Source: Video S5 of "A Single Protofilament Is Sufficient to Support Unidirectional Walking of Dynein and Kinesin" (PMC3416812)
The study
The authors assemble purified porcine brain tubulin into microtubules or into zinc-induced polymers (zinc-sheets and zinc-macrotubes), whose protofilaments are arranged differently. They test how dynein and kinesin work with each type, using polymers on motor-coated glass and single motor molecules on polymers.

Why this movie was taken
It is the ordinary-microtubule case on kinesin, for comparison with zinc-sheets and with glutaraldehyde-fixed polymers; these microtubules are not fixed. There are no cells. Recombinant rat kinesin-1 dimers (RK430-Avi) are tethered to the glass through biotinylated BSA and streptavidin, the surface is blocked with casein, and the buffer contains 1 mM ATP and paclitaxel. Imaging is dark-field, in greyscale: contrast is scattered light, with no fluorescent marker. The paper does not say what the bright spots are. Single panel; yellow scale bar 2 µm. Playback is 40 times real speed; the frame interval is not stated and no clock is printed.

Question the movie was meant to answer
How do microtubules behave over time on a kinesin-coated surface, and if they change position, what paths do they take?

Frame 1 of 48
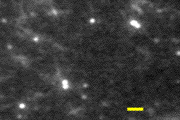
Kinesin-1 is the only motor in this cell-free system: truncated rat dimers held to the glass by biotin-streptavidin links, so they cannot travel and must instead push whatever filament they grip. Each head binds a tubulin dimer, and ATP hydrolysis drives the two heads in alternating 8-nm steps toward the microtubule's plus end. With the motor anchored, a microtubule is known from other gliding assays to slide minus end first. Its protofilaments run nearly parallel to its long axis, giving the motors a continuous track, and paclitaxel keeps the lattice from depolymerising. The test is whether these unfixed microtubules move, and whether their paths are straight or curved, as a reference for zinc-sheets, whose neighbouring protofilaments run antiparallel.

At the start, no sharply defined microtubule can be picked out on the motor surface, and the central area enlarged here is essentially empty. The faint, blurred streaks elsewhere may be microtubules above the focal plane, not yet captured by kinesin, though that is a guess. The compact bright scatterers could be tubulin aggregates, protein clumps or debris, so they should not be read as motors. ATP is present, but a single frame cannot show whether anything is gliding.

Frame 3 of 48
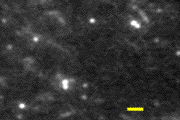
Tethered kinesins are probably already carrying several microtubules lengthwise. The longest, a thin hazy filament running across the upper-left scatterer, advances its front about 0.8 µm over two steps along its own line. Beside the upper bright paired scatterer, a blurred patch resolves into a short rod, and its forward end advances in the same direction at both steps, roughly 1.5 µm in all. A hazy, curved filament between these two also seems to move its front forward. Kinesins walking toward the plus end would push filaments along their own axes like this. Two steps cannot rule out a microtubule settling into focus or swinging from a single attachment, and without a frame interval there is no speed to compare with kinesin's.

The compact scatterers hold their places, so this is not stage drift, and they look stuck to the glass.

Below the lower paired scatterer, a faint short filament shifts the opposite way, which would argue against flow, though it is still blurred. Other hazy patches reshape without a heading and may be loosely held or above focus, where thermal motion rather than motor stepping dominates. No track is yet long enough to judge a path.

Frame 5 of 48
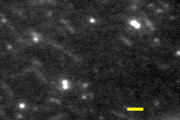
Kinesin-driven gliding is now the best explanation for several of these microtubules. The rod beside the bright paired scatterer keeps its heading, its leading end gaining about 0.6 µm at each step along its own axis, which argues against a swing about one attachment. The hazy curved filament straightens while its front advances at both steps, roughly parallel to that rod. It was probably loosely held at first, then gripped by more motors along its length. The long filament across the upper-left scatterer gains about 1.4 µm, so it moves at a similar pace.

Near the scale bar and below the lower paired scatterer, faint filaments slip along their axes the opposite way, while the compact scatterers stay put. Bulk flow or stage drift would carry everything one way. With randomly placed motors, each microtubule's polarity should set its direction, though the ends cannot be distinguished here.

Below the upper paired scatterer, another short rod sharpens without clearly advancing, so whether it is settling onto the surface remains open. The tracks so far look nearly straight, but they are short.

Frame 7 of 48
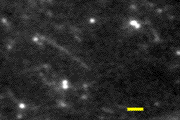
Tethered kinesins are now clearly carrying microtubules lengthwise. The long filament sharpens as its front gains about 1.5 µm over two steps, with the body following the line the front laid down. Its whole length has probably come within reach of several motors, which hold it near the glass and guide it along a nearly straight, slightly bowed path.

Several shorter microtubules advance at a similar 0.5–0.8 µm per step, as expected if one motor type sets the pace. Many share a heading, which could suggest flow, but the one beside the scale bar slides the opposite way along its own axis, and another runs obliquely. Filament polarity explains this better.

The filament near the lower paired scatterer is bent as it nears it, possibly from loose attachment. The short rod below the upper paired scatterer blurs again, so its capture was not secure. The rod beside that scatterer reaches a stationary spot, hiding its exact tip.

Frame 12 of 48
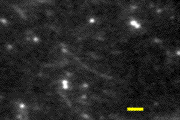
Tethered kinesins are carrying these microtubules continuously, at a pace that does not depend on filament length. The long filament's front gains about 3 µm over five steps, and a short bright rod below the lower paired scatterer covers about the same distance, roughly 0.6 µm per step. This fits motors that step at their own ATP-limited rate under little load, so adding more motors along a filament brings little extra speed.

The long filament's front veers gently and its body follows the new curve. Newly engaged motors probably fix each next stretch of path, while the thin free tip wanders before capture. Its trailing end has pulled away from the stationary scatterer, and a bright spot near that end travels with it, perhaps an attached aggregate.

The filament bent beside the lower paired scatterer apparently slips past it and emerges beyond on a steeper heading, so the obstacle did not stall it, though glare hides any contact. Many headings remain similar, so a directional bias cannot be excluded.

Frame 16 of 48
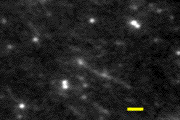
The kinesins move the long microtubule as one intact filament along a single, gently curved track. Its front and the bright spot near its trailing end both advance about 2.5 µm, so this is transport, not growth or shrinkage of the polymer. The trailing spot now lies where the body lay before, and the body passes through the front's old position. Motors spread along the filament probably confine it sideways, so only the free tip chooses the route.

A thin filament approaching the scatterer at upper left covers about the same distance, and the one below the lower paired scatterer has glided clear of it, about 2 µm. The shared, sustained pace fits unloaded stepping with ample ATP.

The brightening midway along the long filament does not travel with it and even slips slightly backward, so it may be a second filament overlapping it. A small spot above the lower paired scatterer creeps forward unevenly, so not every compact scatterer is stuck. Most headings remain similar, leaving the bias unexplained.

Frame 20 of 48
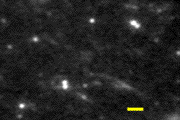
Kinesins keep driving the microtubules lengthwise, but their sideways grip looks uneven. The long filament's faint front advances about 2.5 µm, while its trailing end drifts off the laid-down track by roughly half a micrometre. The body is therefore no longer confined along its whole length, probably because few motors hold the rear. The bright spot there keeps nearly the usual pace but on a steeper line, and it fades as haze appears behind it, so it may be coming loose from the filament, though defocus could also explain this.

Below the lower paired scatterer, a filament slides back toward it: its far end withdraws over three steps while its near end extends. This opposite heading favours polarity-set direction over flow. Nearby, the creeping "spot" is now elongated and has moved about 2 µm, so it is probably a short microtubule at the common pace.

The thin filament at the upper-left scatterer appears beyond it on a shallower heading, suggesting it was deflected but not stopped.

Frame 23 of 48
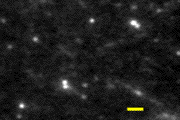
Kinesins keep the microtubules gliding, but the long filament's rear is becoming hard to define. Its front gains about 2 µm along the same gentle curve. Its mid-body brightening, which did not travel earlier, condenses into a compact spot and moves forward by a similar distance, though unevenly; it may be an attached aggregate, or the end of an overlapping filament now carried the same way. The bright spot that had marked the rear drops behind, creeping only about 0.8 µm, so it is no longer carried with the filament. That suggests detached or weakly held material.

The short microtubule that passed the lower paired scatterer advances about 1.7 µm and now runs just beside the long filament's rear. Two filaments this close may be mistaken for one.

The opposite-heading filament's far end withdraws to a bright spot and then stops there, while the stretch toward the lower paired scatterer persists. Either its rear is pinned or a stuck particle is hiding its end. A faint filament straightens and extends beyond that scatterer, possibly its front being pulled onward. The thin filament past the upper-left scatterer advances about 1.5–2 µm, so the motors remain active.

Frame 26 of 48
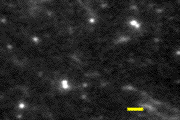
Kinesins are driving neighbouring microtubules in opposite directions on the same surface, as expected if each filament's polarity sets its heading. Near the scale bar, a filament end advances backward alongside the long microtubule, about 0.6 µm per step, while the bright end at the long one's rear gains about 2 µm the other way. That bright end continues, without a break or change of pace, the track of the short microtubule that was running beside the rear. It is therefore probably this short filament, now in line with the long one, and the true rear is hidden close to it.

The filament beside the lower paired scatterer has now withdrawn from the bright spot, which stays put. That favours a stuck particle hiding its end over a pinned rear. A faint stretch beyond the scatterer keeps moving away, probably the same filament's front.

The long filament's compact spot elongates into an oblique streak and fades, which fits an overlapping filament end better than a rigid aggregate. The apparent bend there may be two filaments crossing or local slack between motors.

Below the upper paired scatterer, another rod glides toward it by about 1.5 µm, and the thin filament past the upper-left scatterer covers a similar distance. A new filament reaches the scatterer at top centre, with its tip hidden by glare.

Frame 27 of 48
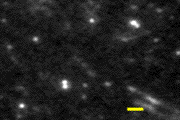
Tethered kinesins are still sliding oppositely oriented microtubules past each other near the scale bar. The short microtubule in line with the long one's rear gains about 0.5 µm, while the neighbour's leading end advances roughly 0.7 µm the opposite way. Both keep to the usual pace, so neither visibly hinders the other, as expected if each is driven by its own motors on the glass. The spot left behind the long filament creeps about 0.5 µm after it and sharpens. That is close to gliding pace, so it could be a short microtubule rather than detached debris.

Below the upper paired scatterer, the rod seems to extend about 2.5 µm farther in one step, too much for gliding. Either more of a bowed microtubule has dropped toward the surface, or a second filament lies across it.

The oblique line in the centre is probably the thin filament that passed the upper-left scatterer, because it continues that track at about the usual pace. A faint short piece in line ahead of it makes the line look longer. The filament at top centre blurs again, suggesting insecure capture.

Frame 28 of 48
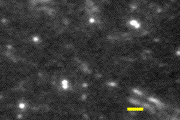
Kinesins keep the opposite movers near the scale bar sliding past each other, with the ordinary pace largely held on both sides. The short microtubule at the long one's rear gains about 0.7 µm, while the neighbour's leading end advances roughly 0.8 µm the other way and draws level with the short one's rear, without visibly stalling. The brighter stretch ahead gains less and looks more curved, so the gap between them narrows. That stretch may belong to the long filament and change height as it glides, or slack may be building where the rear is pushed faster, but one step cannot decide.

The spot left behind advances about 0.6 µm and elongates, strengthening the case for a short, independently driven microtubule over debris.

Below the upper paired scatterer, the bright patch now lies about 1.5 µm back from where the rod was. That is too far for one step of gliding, so it is more likely a second filament lying on nearly the same line than the rod reversing or lifting off. The central thin filament stays hazy, showing no clear gliding in this step.

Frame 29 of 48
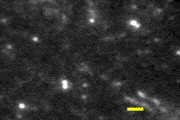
Kinesins continue to slide the opposite movers near the scale bar past each other. The short microtubule at the long one's rear and the neighbour's leading end each advance about 0.6 µm in opposite directions. The neighbour's front is now behind the short one's rear, so their overlap is shrinking, still without any visible cost in speed.

The long filament looks unevenly held. The short one behind it turns steeper, and the curved bright stretch ahead breaks into two patches with a faint link behind them, giving a slightly wavy outline. Probably the long filament rises and falls between widely spaced motors, scattering less where it leaves focus; in other kinesin assays the height of a gliding microtubule does vary between bound motors [PMC6510761]. The patches are too indistinct to track as fixed marks.

The short object left behind gains another 0.6 µm or so, which further favours a separately driven short microtubule, although it dims. A faint one behind it moves about 0.6 µm. Below the upper paired scatterer, the patch shifts back again by about 0.4 µm, which supports a second, opposite-heading filament. The central thin filament stays hazy.

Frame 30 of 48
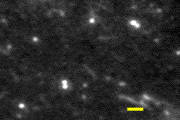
Kinesins are carrying the opposite movers near the scale bar apart. The short microtubule at the long one's rear moves on about 0.7 µm, while the neighbour's leading end gains about 0.7 µm the opposite way, so their overlap keeps shrinking. The neighbour's visible rear withdraws by about as much as its front gains, so kinesin is translocating an intact polymer, not one that is growing. Its rear brightens close to the short one's end, but the two are too close to tell contact from blur.

The two patches on the long microtubule rejoin into a more continuous, straighter stretch. That favours a filament rising and falling between sparse motors over lasting slack.

The short object left behind and the faint one behind it each advance about 0.5–0.6 µm, again at gliding pace. The central thin filament sharpens into a line farther along its old track, so it has probably kept gliding while out of focus. Below the upper paired scatterer, the opposite-heading filament gains about 0.7 µm, its second step at gliding pace or near it, so a separate microtubule now fits better than a reversal.

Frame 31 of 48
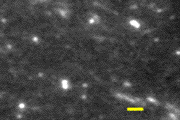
Kinesins have now carried the opposite movers near the scale bar clear of each other. The short microtubule at the long one's rear gains about 0.7 µm, while the neighbour's leading end advances about 0.7 µm the opposite way, opening a gap between them. They separate with no visible pause or dragging, so last frame's bright junction was probably optical overlap or passing contact rather than a lasting link. The neighbour's rear now looks forked, perhaps because a faint second filament lies beside it.

A dim gap opens ahead of the short microtubule. This fits two separate filaments travelling in line at one pace, though a single filament rising from focus between sparse motors could look the same. The whole field is brighter in this frame, so a sharper outline says little.

The short object left behind and the faint one behind it keep to gliding pace, at 0.6–0.7 µm. The central thin filament fades but has shifted along its axis on the same track. A filament near top centre appears along its length at once, probably by moving into focus.

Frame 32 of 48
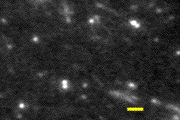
Kinesins keep the opposite movers near the scale bar moving apart. The neighbour's leading end gains about 0.6 µm, while the short microtubule at the long one's rear advances about 0.5 µm the other way, widening the gap. Neither speeds up on separating, so passing probably imposed little drag. The neighbour's fork persists, and its upper branch shifts with the filament by about 0.5 µm. That suggests a second filament or splayed end carried along with it, more than a chance crossing with something fixed.

The dim gap ahead of the short microtubule narrows, because the near edge of the stretch beyond barely moves. Changing height in the long filament can explain that edge, while the short one's long independent track still favours a separate microtubule.

The short object left behind gains another 0.6 µm. The central thin filament shifts along its axis again by about as much, making gliding there more likely, though it stays faint. The hazy material near the top stretches along one line and its lower end extends by 0.8 µm or so. It may be a filament coming into focus rather than loose debris, but one step cannot decide.

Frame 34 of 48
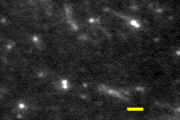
Kinesins are probably propelling a microtubule near the top. The hazy material there resolves into a filament whose leading end advances about 0.6 µm per step on one heading. Its front sharpens first while the rear stays blurred, which fits motors gripping the tip before the rest is drawn down. Not far below it, the filament that left the upper paired scatterer keeps its opposite heading, gaining roughly 1.5 µm in two steps, though it is faint.

Another filament glides into the upper paired scatterer. Its trailing bright end gains about 1 µm in two steps as the body becomes clear up to the glare, so it has not stalled, though its tip is hidden.

The forked filament near the scale bar advances about 1.4 µm the opposite way with both branches in tow, so they are either a splayed end or co-moving partners. Its front blurs where it meets the central thin filament coming the other way, and the two can no longer be separated. The short object left behind roughly keeps its pace but dims, and the stretch at the long microtubule's rear fades, probably from changing height.

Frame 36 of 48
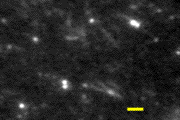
Kinesins are carrying two microtubules across each other near the top. The front of the filament descending there blurs but lies about 1 µm farther along its line, so it has not clearly lost its grip. The short streak beside it, on a very different heading, is best read as the opposite-heading filament that left the upper paired scatterer, since it falls on that track at the expected distance. Haze around the crossing hides how the two meet.

Motors also move the filament beside the top-centre scatterer. Its front advances about 0.7 µm at each step along one line, and its rear now seems clear of that obstacle. The filament at the upper paired scatterer slides on, its trailing end gaining about 1.5 µm while a faint stretch appears beyond, so it has probably passed through.

The forked filament's rear advances roughly 0.9 µm, yet its brightest spot stays put. That spot is therefore not an attached mark. It sits where the forked pair overlaps the thin filament coming the other way, so it may be their crossing, or a place where a filament is held in focus. The pair's tip merges with a stationary scatterer, so its true advance is hidden. The short object left behind dims almost out of sight.

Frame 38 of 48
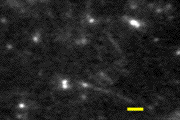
Kinesins are carrying one microtubule out of the forked pair in the opposite direction to the one I had been following. The lower branch's far end, beyond the old fork, advances about 0.6 µm or more per step, and the filament now looks like a thin, gently bowed line. Its position and pace fit the central thin filament that merged here earlier, so this is probably another case of oppositely oriented filaments passing on one surface.

The upper branch blurs, then reappears as a separate short filament to the side. This favours a second microtubule over a splayed end. The bright spot between them fades, as expected if it marked a crossing and not a stuck particle. The scatterer at the other end stays fixed but brightens, probably because the opposite mover's tip is passing over it.

The filament beyond the top-centre scatterer glides about 1 µm, curving slightly. Near the top, the descending filament's front moves on about 0.8 µm and turns more steeply, while the opposite-heading one beside it fades. The faint stretch past the upper paired scatterer disappears, leaving passage there unconfirmed.

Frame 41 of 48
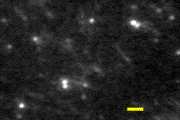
Kinesins have pulled apart what looked like one bowed microtubule: it was two filaments overlapping end to end. One glides on past the scale bar, its trailing end receding about 0.7 µm per step. The other moves the opposite way, its front reaching the lower paired scatterer while its rear later withdraws. The bright spot on this line is the small stationary scatterer that has been there from the start, so the filament passes it without being stopped.

The former upper branch shifts along its own axis by about 0.9 µm in this same opposite direction, further support for a separate microtubule.

A filament now emerges beyond the upper paired scatterer and lengthens at about gliding pace, while the bright stretch behind fades. This favours passage, on a slightly bent path. The filament past the top-centre scatterer gains about 1.6 µm at both ends, so it is transported intact. Near the top, the descending filament's tip advances a little farther before it blurs, and the filament heading the other way reaches the upper-left scatterer, so their crossing stopped neither. Fresh oblique filaments appear at upper left, still hazy.

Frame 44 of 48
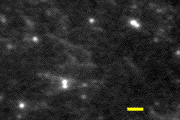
Tethered kinesins keep pushing a microtubule past an obstacle on a slightly bent path. The filament that reached the lower paired scatterer now emerges on its far side, still on its opposite heading, as its stretch behind the scatterer fades. The new part lengthens by over 1 µm per step, faster than gliding, so it is probably also dropping into focus, and its tip merges with a faint stationary spot. The match in heading favours passage, though glare hides the crossing.

The microtubule past the top-centre scatterer advances about 2 µm at both ends, so the ordinary pace and intact transport continue. One of the upper-left filaments sharpens and moves about 1 µm along its axis, suggesting capture.

Beyond the upper paired scatterer, the emerging filament breaks into haze, so its grip may not be secure. Between the upper-left and lower paired scatterers, a long oblique filament appears over several micrometres at once, probably settling from above, without demonstrated gliding. The bent outline below it includes the former upper branch, which keeps its opposite heading and about its pace, where it meets a second hazy filament.

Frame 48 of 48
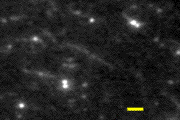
Tethered kinesins have now captured the long oblique microtubule that I had only guessed was settling, and they are driving it lengthwise. Its rear advances about 2.2 µm over four steps, at the usual pace, along a gently bowed path. Its front gains about 3 µm, mostly in the last two steps, probably because the tip also dropped into focus.

Between that filament and the lower paired scatterer, a short rod slides the opposite way at about 0.5 µm per step. It lies on the track of the former upper branch of the forked pair, so it is probably that same microtubule, still holding its heading. The microtubule leaving the lower paired scatterer has almost cleared it. Its front seems to pause, then passes the stationary spot and moves about 1.5 µm beyond, so neither obstacle trapped it.

Over the movie, the better-tracked microtubules follow their own axes on straight or gently curved paths, in both directions, without visible reversals. One pair of opposite movements below the upper paired scatterer is best read as two filaments, but a reversal there is not strictly excluded. This fits kinesin on nearly parallel protofilaments. The excess of one heading remains unexplained, and true speed unknown.

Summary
Kinesin-1 dimers anchored to the glass step toward a microtubule's plus end using ATP, so the filament slides instead of the motor. Minus-end-leading motion is known from other work [PMC8866476]; the ends cannot be told apart here. Times are frame numbers because no interval is given. In frame 1 no filament is sharply defined, but by frames 1–7 short rods and one long filament are advancing along their axes. Through frame 23 the long microtubule's front glides about 0.6 µm per frame along one gently curved track. Its body follows until its rear spot drops behind (frames 20–23), and a short microtubule then lines up with its rear. In frames 26–32 that short one and an oppositely moving neighbour pass and separate without visible slowing. A thin filament can be followed from the upper-left scatterer (frames 16–20), across the centre, through an opposite-heading pair (frames 34–37) and on past the scale bar. Others apparently continue past bright scatterers, though glare hides the crossings, while some blur away. By frame 48 a newly captured bowed microtubule is gliding. Most compact scatterers stay fixed, ruling out stage drift.

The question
Microtubules on this kinesin surface glide persistently, lengthwise, on straight or gently curved paths, in two opposite directions, and no well-tracked one visibly reverses. One V-shaped pair of movements below the upper paired scatterer (frames 21–35) is best read as two filaments, without quite excluding a reversal. The body mostly follows its front, although the long filament's rear slipped sideways by about half a micrometre (frame 20). Frames 7–16 show the path best, frames 26–38 the opposite headings, and frames 44–48 the same behaviour in later filaments. The movie answers clearly that they move and that tracks are nearly straight over several micrometres, in the best cases more than 10 µm. It answers only partly for whole trajectories, because filaments leave focus or the field. It gives no absolute speed, and by itself no comparison with zinc-sheets or fixed polymers.

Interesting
1. Short, long and passing filaments share a pace of roughly 0.5–0.7 µm per frame, and the two opposite headings have nearly the same pace (about 0.5 µm per frame averaged over the field). Motor number may matter little under low load, and passing may add little drag. Confidence is moderate, since tips often blur. Test: track labelled filaments at several kinesin densities with known timing.

2. Stretches of filament blur and sharpen, and some captures fail. Widely spaced motors may leave segments free to fluctuate in height; in other assays interference microscopy shows the height and reveals where motors are bound [PMC6510761]. A free tip would then set the path, although simulations suggest the bent part reaches past the first motor [PMC8866476]. Confidence is moderate to low, because overlapping filaments look similar and several apparent height changes here were two filaments. Test: measure height while varying motor density, and see whether tracks straighten.

3. Moving filaments mostly share one axis, with more going one way along it than the other. Flow during loading may have aligned them before capture, with polarity then choosing the heading, or the sample may simply be small. Steady flow during the movie is less likely, since it should bend opposite movers round, as a uniform force does in simulations [PMC8866476]. Confidence in the shared axis is moderate to high; confidence in any cause is low. Test: use polarity-marked microtubules, rotate or reverse the flow during loading, and count headings over many fields.

